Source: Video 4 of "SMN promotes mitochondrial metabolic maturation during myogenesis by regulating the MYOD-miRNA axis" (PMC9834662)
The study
The authors examine the role of the SMN protein, which is deficient in spinal muscular atrophy (SMA), in skeletal muscle differentiation, using cell lines, human iPSCs and muscle stem cells from Δ7-SMA model mice.

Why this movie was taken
It is part of a test of contraction in cultured myotubes. Muscle stem cells from neonatal Δ7-SMA mice (tibialis anterior muscle, according to the related figure) were differentiated into myotubes in low-serum medium and filmed under continuous square-wave electrical stimulation (25 V) with a Sony SI8000 cell motion imaging system. This is the no-microRNA condition; the related figure includes an empty-vector control, but the caption does not say whether these cells carry it. Single panel, labelled ROI 0: a grey, unstained image of the culture, overlaid with a colour map from the motion analysis software. Colour reports local motion, not a fluorescent marker; no colour key is given. The first frame has no overlay. Frame interval and scale are not stated. Companion movies show wild-type and microRNA-treated cells.

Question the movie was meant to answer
Where, how much and when do these myotubes move during electrical stimulation?

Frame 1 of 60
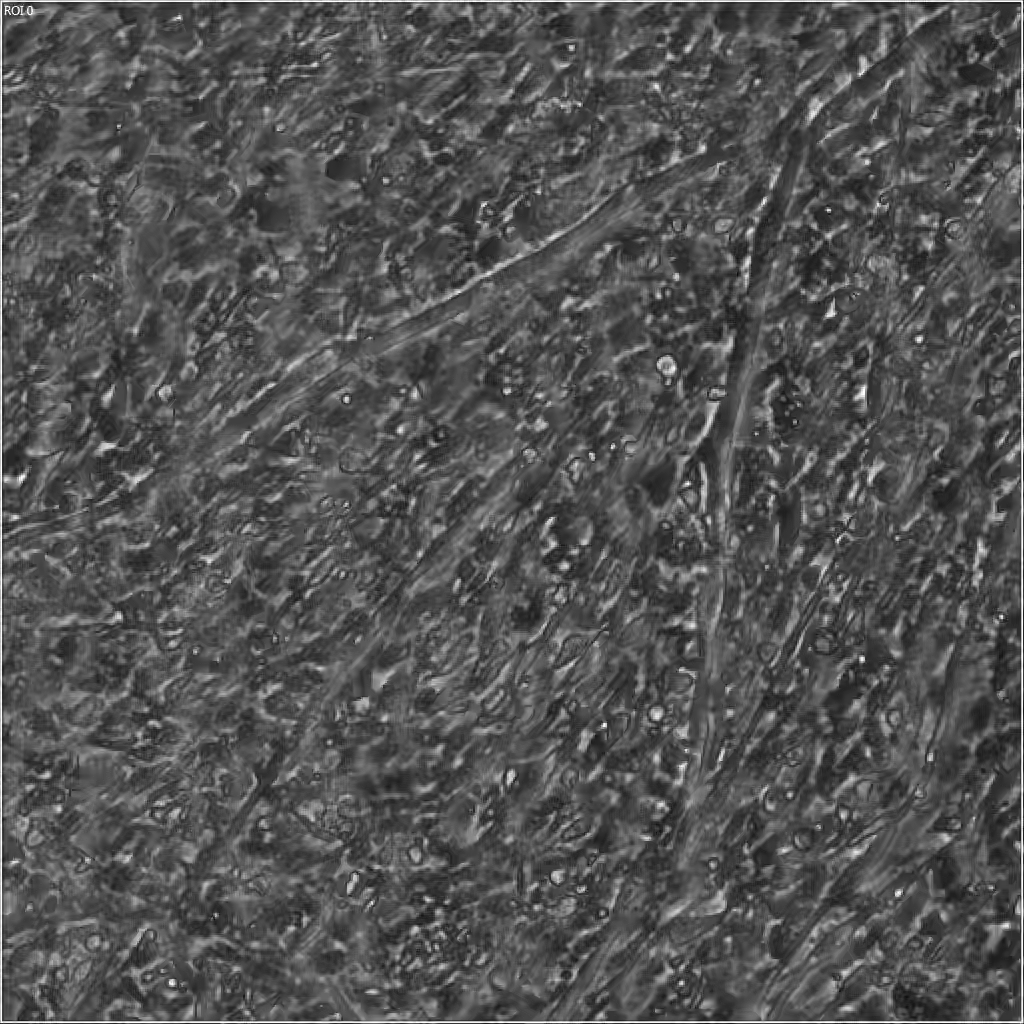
Muscle stem cells from SMN-deficient mice have left the cycle of division, at least in part, and fused into myotubes, the multinucleated precursors of muscle fibres. In a mature enough myotube, a field pulse depolarises the membrane, voltage sensors in it open ryanodine receptors on the sarcoplasmic reticulum, and the released calcium lets myosin pull on actin. The cell shortens along its axis, then relaxes as SERCA pumps the calcium back. Stimulation bypasses the motor neuron, so any failure to twitch would lie in the muscle cells themselves: too little fusion, immature sarcomeres, poor calcium handling or too little ATP. The motion map will test that output, though it cannot tell these causes apart.

Here the culture has differentiated unevenly. A few long, smooth-sided myotubes cross the field, two of them converging toward one end, with fainter ones running roughly parallel elsewhere. Between them lies a crowded layer of short or spindle-shaped cells, probably unfused myoblasts and other mononucleated cells, with scattered rounded cells or debris. Nuclei and striations cannot be resolved, so fusion and sarcomere maturity are inferred from shape alone. Without a motion overlay, this frame gives the anatomy but does not show whether any myotube is contracting.

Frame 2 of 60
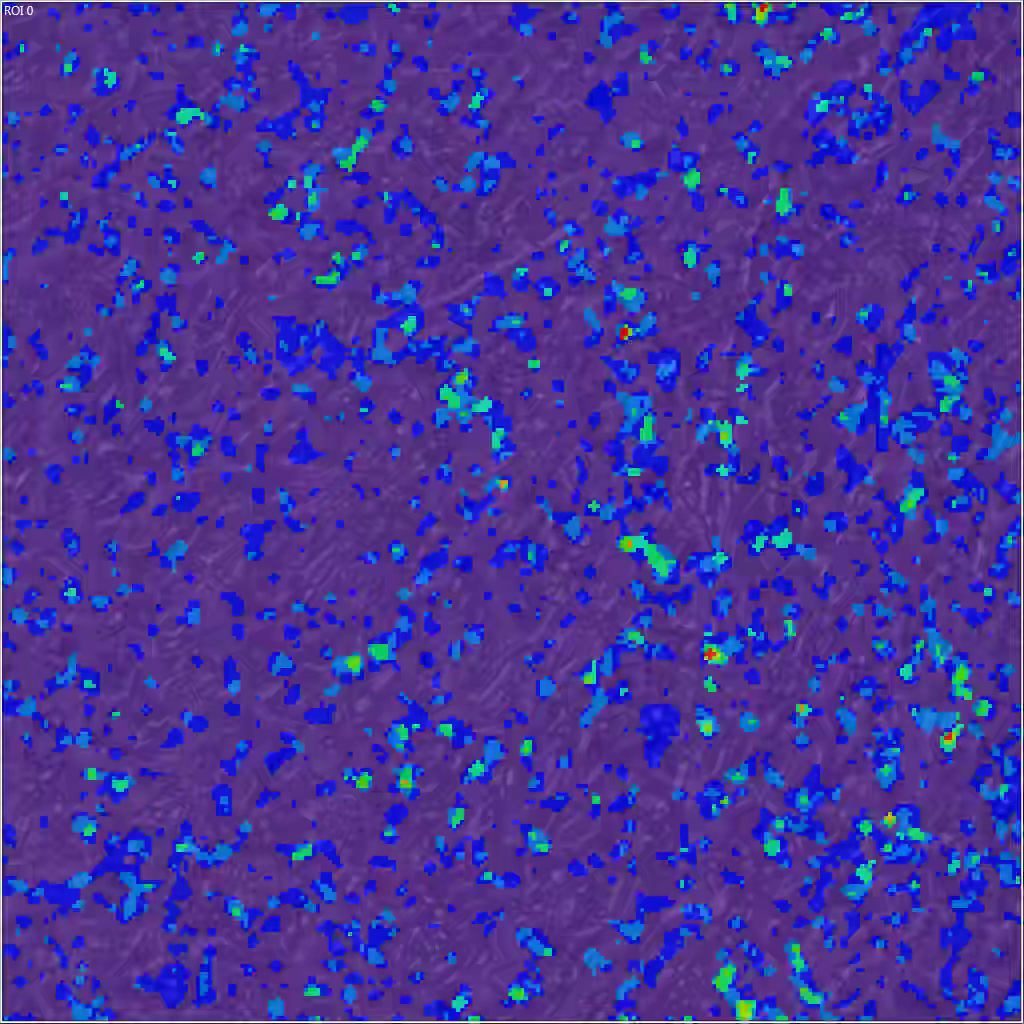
The myotubes are not shortening as whole cells at this moment. An action potential spreading along a myotube should release calcium along much of its length, so the sarcomeres pull nearly together and the cell, with the neighbours it tugs, should register as a long, coherent band of motion. Instead, the first motion map shows small, disconnected patches across the whole culture. Neither of the two long converging myotubes is traced along its length, and most of the field sits at the background level.

The few probably fastest spots are only a small fraction of a myotube's length, too small for a whole-cell twitch. They could be jostling loose cells, local membrane or organelle movement, weak local contractions, or tracking noise. The map's sudden appearance is the overlay starting, not the cells responding. One quiet frame could also fall between pulses, so it does not yet show that these SMN-deficient myotubes fail to contract.

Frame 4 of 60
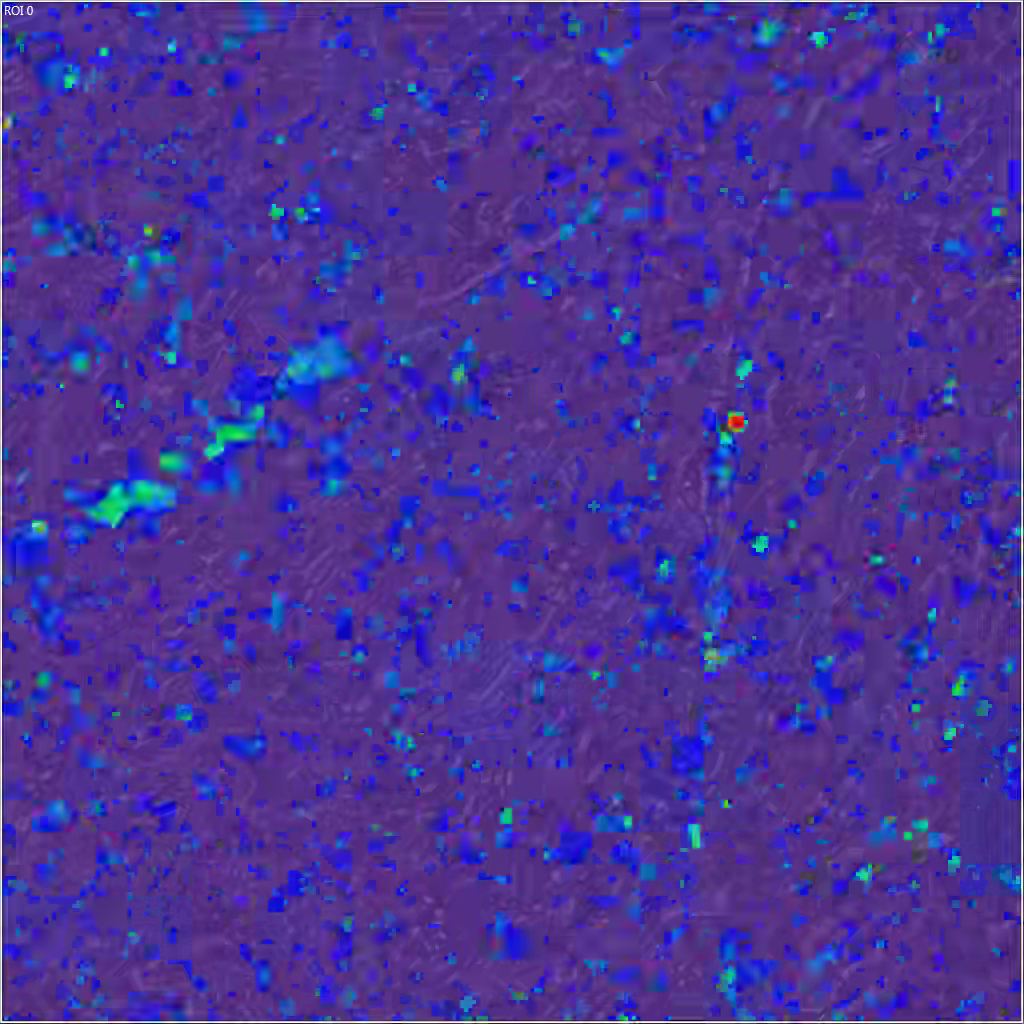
A myotube on one side of the culture now appears to move as a unit, the first plausible twitch. A broken, elongated band of motion runs along the lower stretch of the oblique line of muscle, and it was absent one frame earlier. Scattered noise would not be expected to line up this way, but sarcomeres pulling together after calcium release would. Gaps in the band may be stretches held by the substrate or neighbours, or poorly assembled sarcomeres. The map gives motion without direction, so this could be shortening or relaxation. One frame earlier a much fainter chain lay along the opposite, upper end of the same line, so the two ends may not move at quite the same moment.

A thinner, patchier chain follows the upright myotube, with one intense spot on it. Most of the culture still shows only scattered patches, so any response is confined to a few cells. The quiet map at frame 2 probably preceded this movement, but one frame cannot link it to a pulse.

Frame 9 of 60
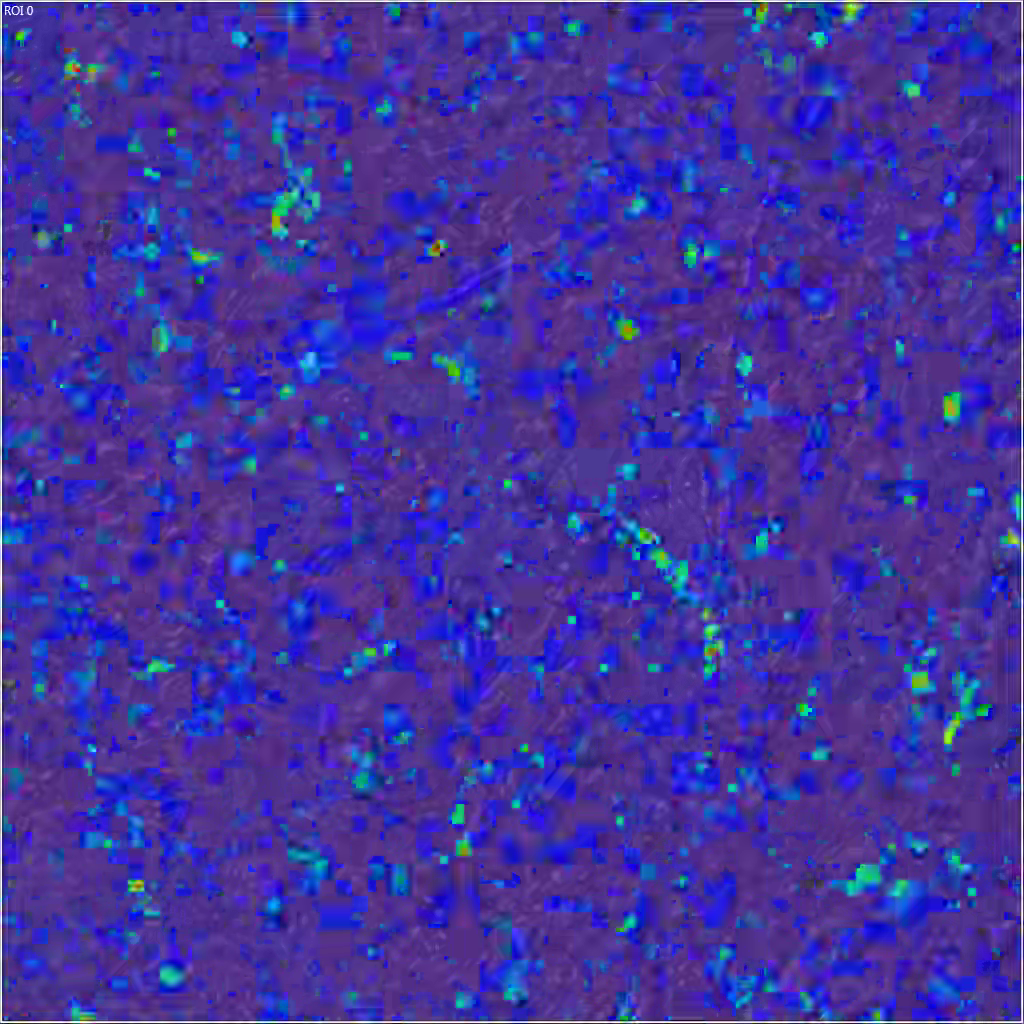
The oblique muscle's twitch ends on the map almost at once, but the cell itself returns slowly. Its band had gone one frame later and no second band followed. In the companion unprocessed film of the same field, however, the lower stretch shifts at frames 4–6 by well under the cell's width and slides back gradually over the next few frames. That is the shape expected of a twitch: sarcomeres shorten quickly after calcium release, then lengthen more slowly as SERCA clears the calcium, too slowly for a speed map to register.

A slanting, curved chain of weak patches has gathered beside the upright myotube. No second myotube runs along it; the cells there lie in another direction, so this is not a myotube contracting along its axis. A fine ringed pattern, the look of an out-of-focus particle above the cells, is beginning to disturb the unprocessed image at this site. Floating debris is therefore the likelier source. Small patches have also become denser across the culture without outlining any myotube, which points to tracking noise rather than to a response of the cells.

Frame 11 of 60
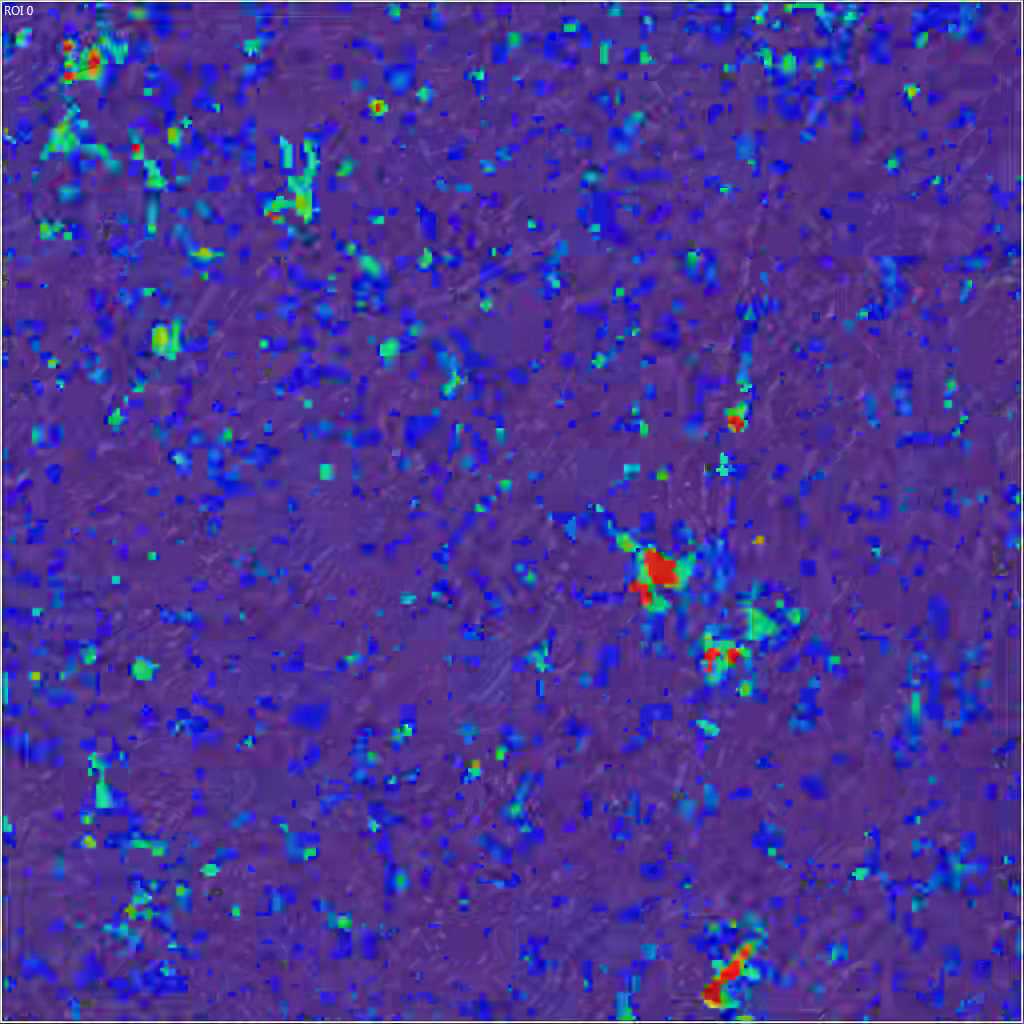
The strongest motion so far comes from beside the upright myotube, but it probably does not come from muscle. Two intense patches have grown there over two frames, one next to the myotube and one reaching across its edge, and a third has risen farther down. In the unprocessed film, concentric rings surround both upper patches, like the shadows of out-of-focus particles floating above the cell layer, and the third site looks similar. Such shadows change the image locally, and the motion software reads that change as movement.

The upright myotube beneath gives no clear sign of contracting: its edge stays in place in the unprocessed film, and the stretches between patches remain quiet. Near-simultaneous onset at separate sites could suggest one pulse exciting several cells, but debris entering the light path or stirred by the medium would do the same. The sideways spread of the patches also fits blurred shadows crossing cell boundaries better than neighbours being tugged. Much of the central cell layer has quietened meanwhile, so the earlier diffuse rise was probably not a shared contractile response.

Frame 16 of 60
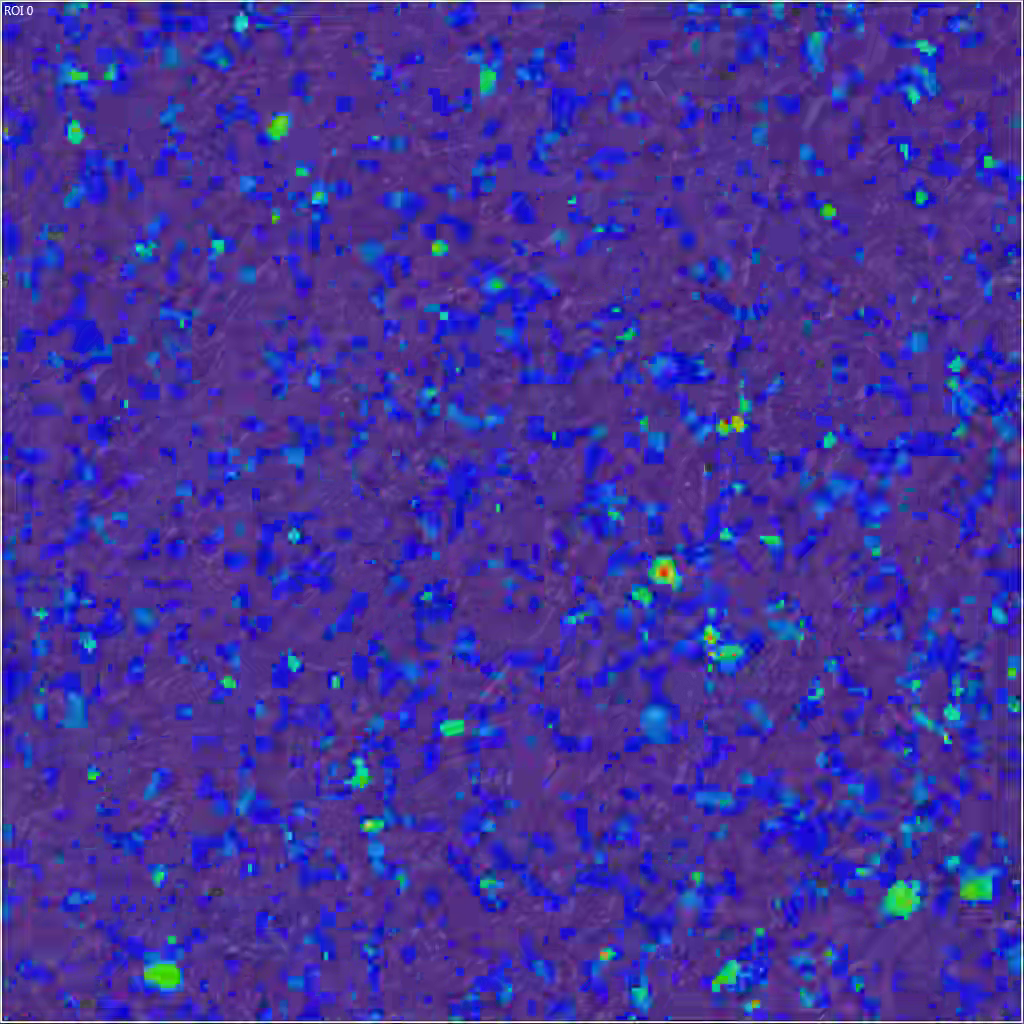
The muscle is mostly quiet, and the bright bout beside the upright myotube subsides without any twitch. The patch beside the myotube dips, recovers and shrinks to a small core, while the one reaching across its edge fades gradually. A patch farther down and a cluster across the culture weaken over the same last two frames.

The core beside the myotube has also moved, shifting steadily by a fraction of the myotube's width since it first brightened. In the unprocessed film the ringed shadow shifts with it, and the cluster across the culture is creeping the same way. Cells pulling on fixed attachments should move out and back in place, whereas suspended debris would drift together, so slow flow in the medium is the better explanation for the bout and for its common fading.

The upright myotube has not visibly shifted, and neither it nor the oblique line shows a band. Weak scattered motion rises again as the bout ends and outlines no cell, so it carries no sign of contraction.

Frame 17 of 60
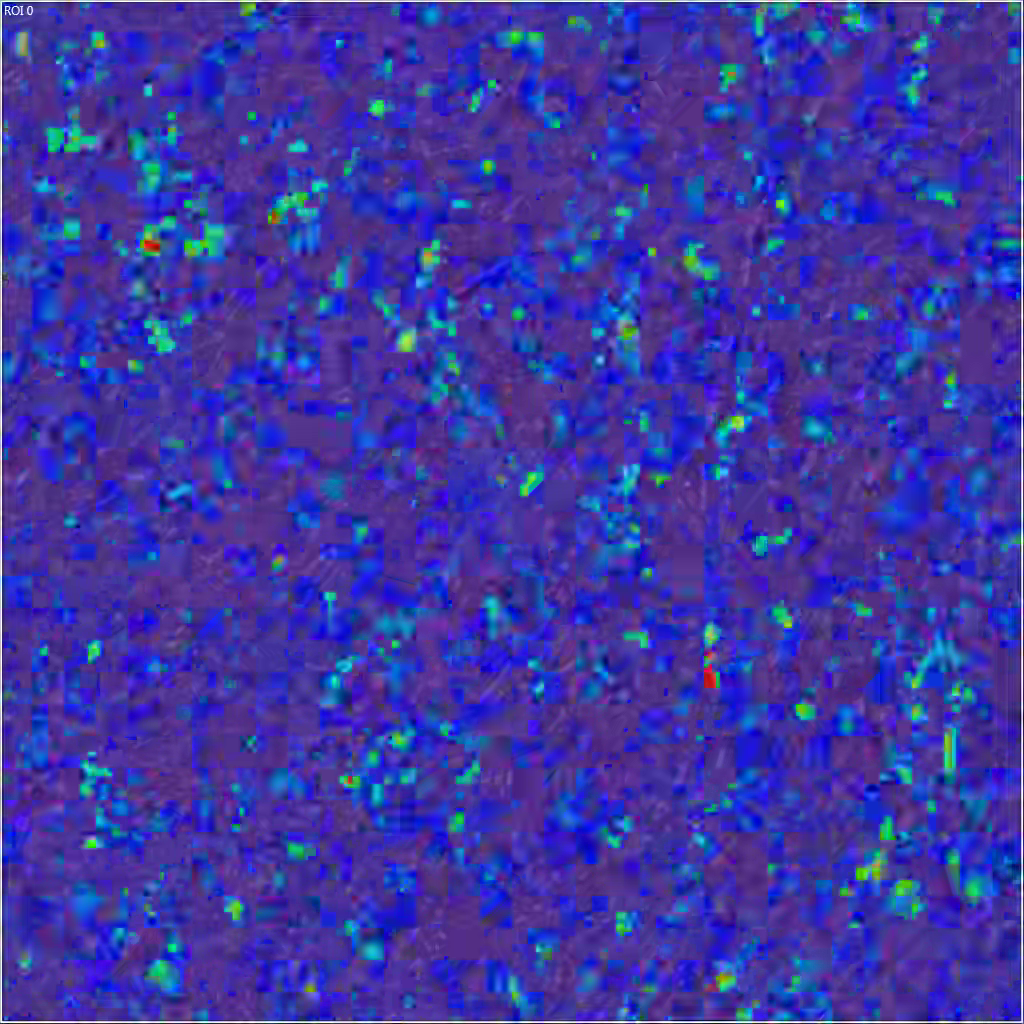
The map flickers almost everywhere at once, but the muscle cells do not shorten. Within one frame, weak and moderate signal thickens across cell layer and myotubes alike. A field pulse reaches every cell together, so stimulation could in principle set this timing. Unfused myoblasts, however, generally lack the sarcomeres and calcium-release machinery to twitch, and no myotube is picked out. The unprocessed film shows no shift of the whole field at this frame, so a jolt of the substrate is unlikely too. That leaves noise in the motion estimate as the best explanation, particularly as many patches have square, grid-like edges.

The core beside the upright myotube disappears while a narrow patch on the myotube's edge intensifies. That edge is smooth and almost featureless along its length, the kind of surface on which motion estimates are least reliable, and a floating particle's shadow overlaps it. The patch is therefore weak evidence of local contraction.

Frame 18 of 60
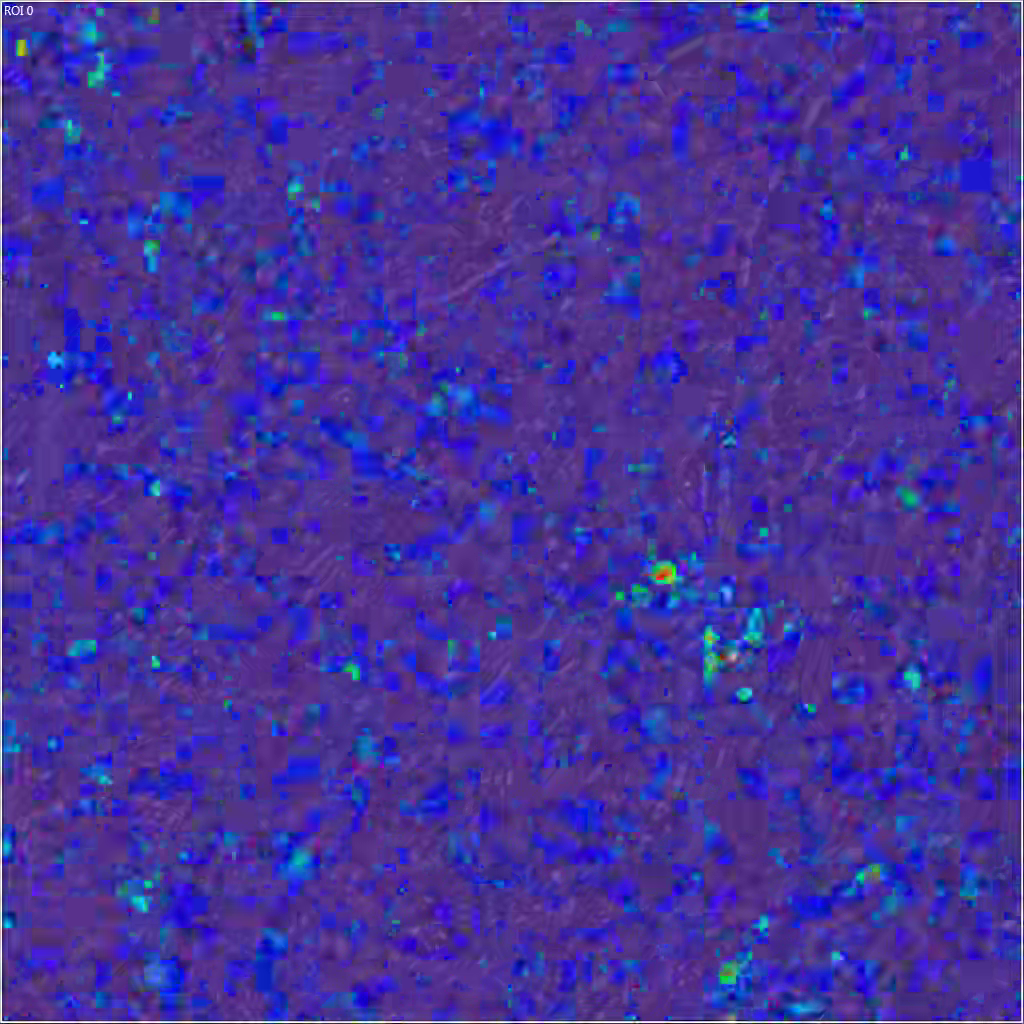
The flicker dies down within one frame and the muscle is at rest: neither the oblique line nor the upright myotube carries a band. Cell layer and myotubes quieten together, as expected of a fluctuation in the motion estimate rather than of sarcomeres shortening in particular cells.

Signal flares again beside the upright myotube, while the patch on the myotube's edge weakens and others appear next to it. Recurrence at this place does not strengthen the case for contraction, because the drifting shadows seen in the unprocessed film are still over the same cells. A wavering out-of-focus particle can brighten and dim from frame to frame without any cell beneath it moving. Weak local pulling under the shadow cannot be excluded, but the signal does not trace either myotube along its length.

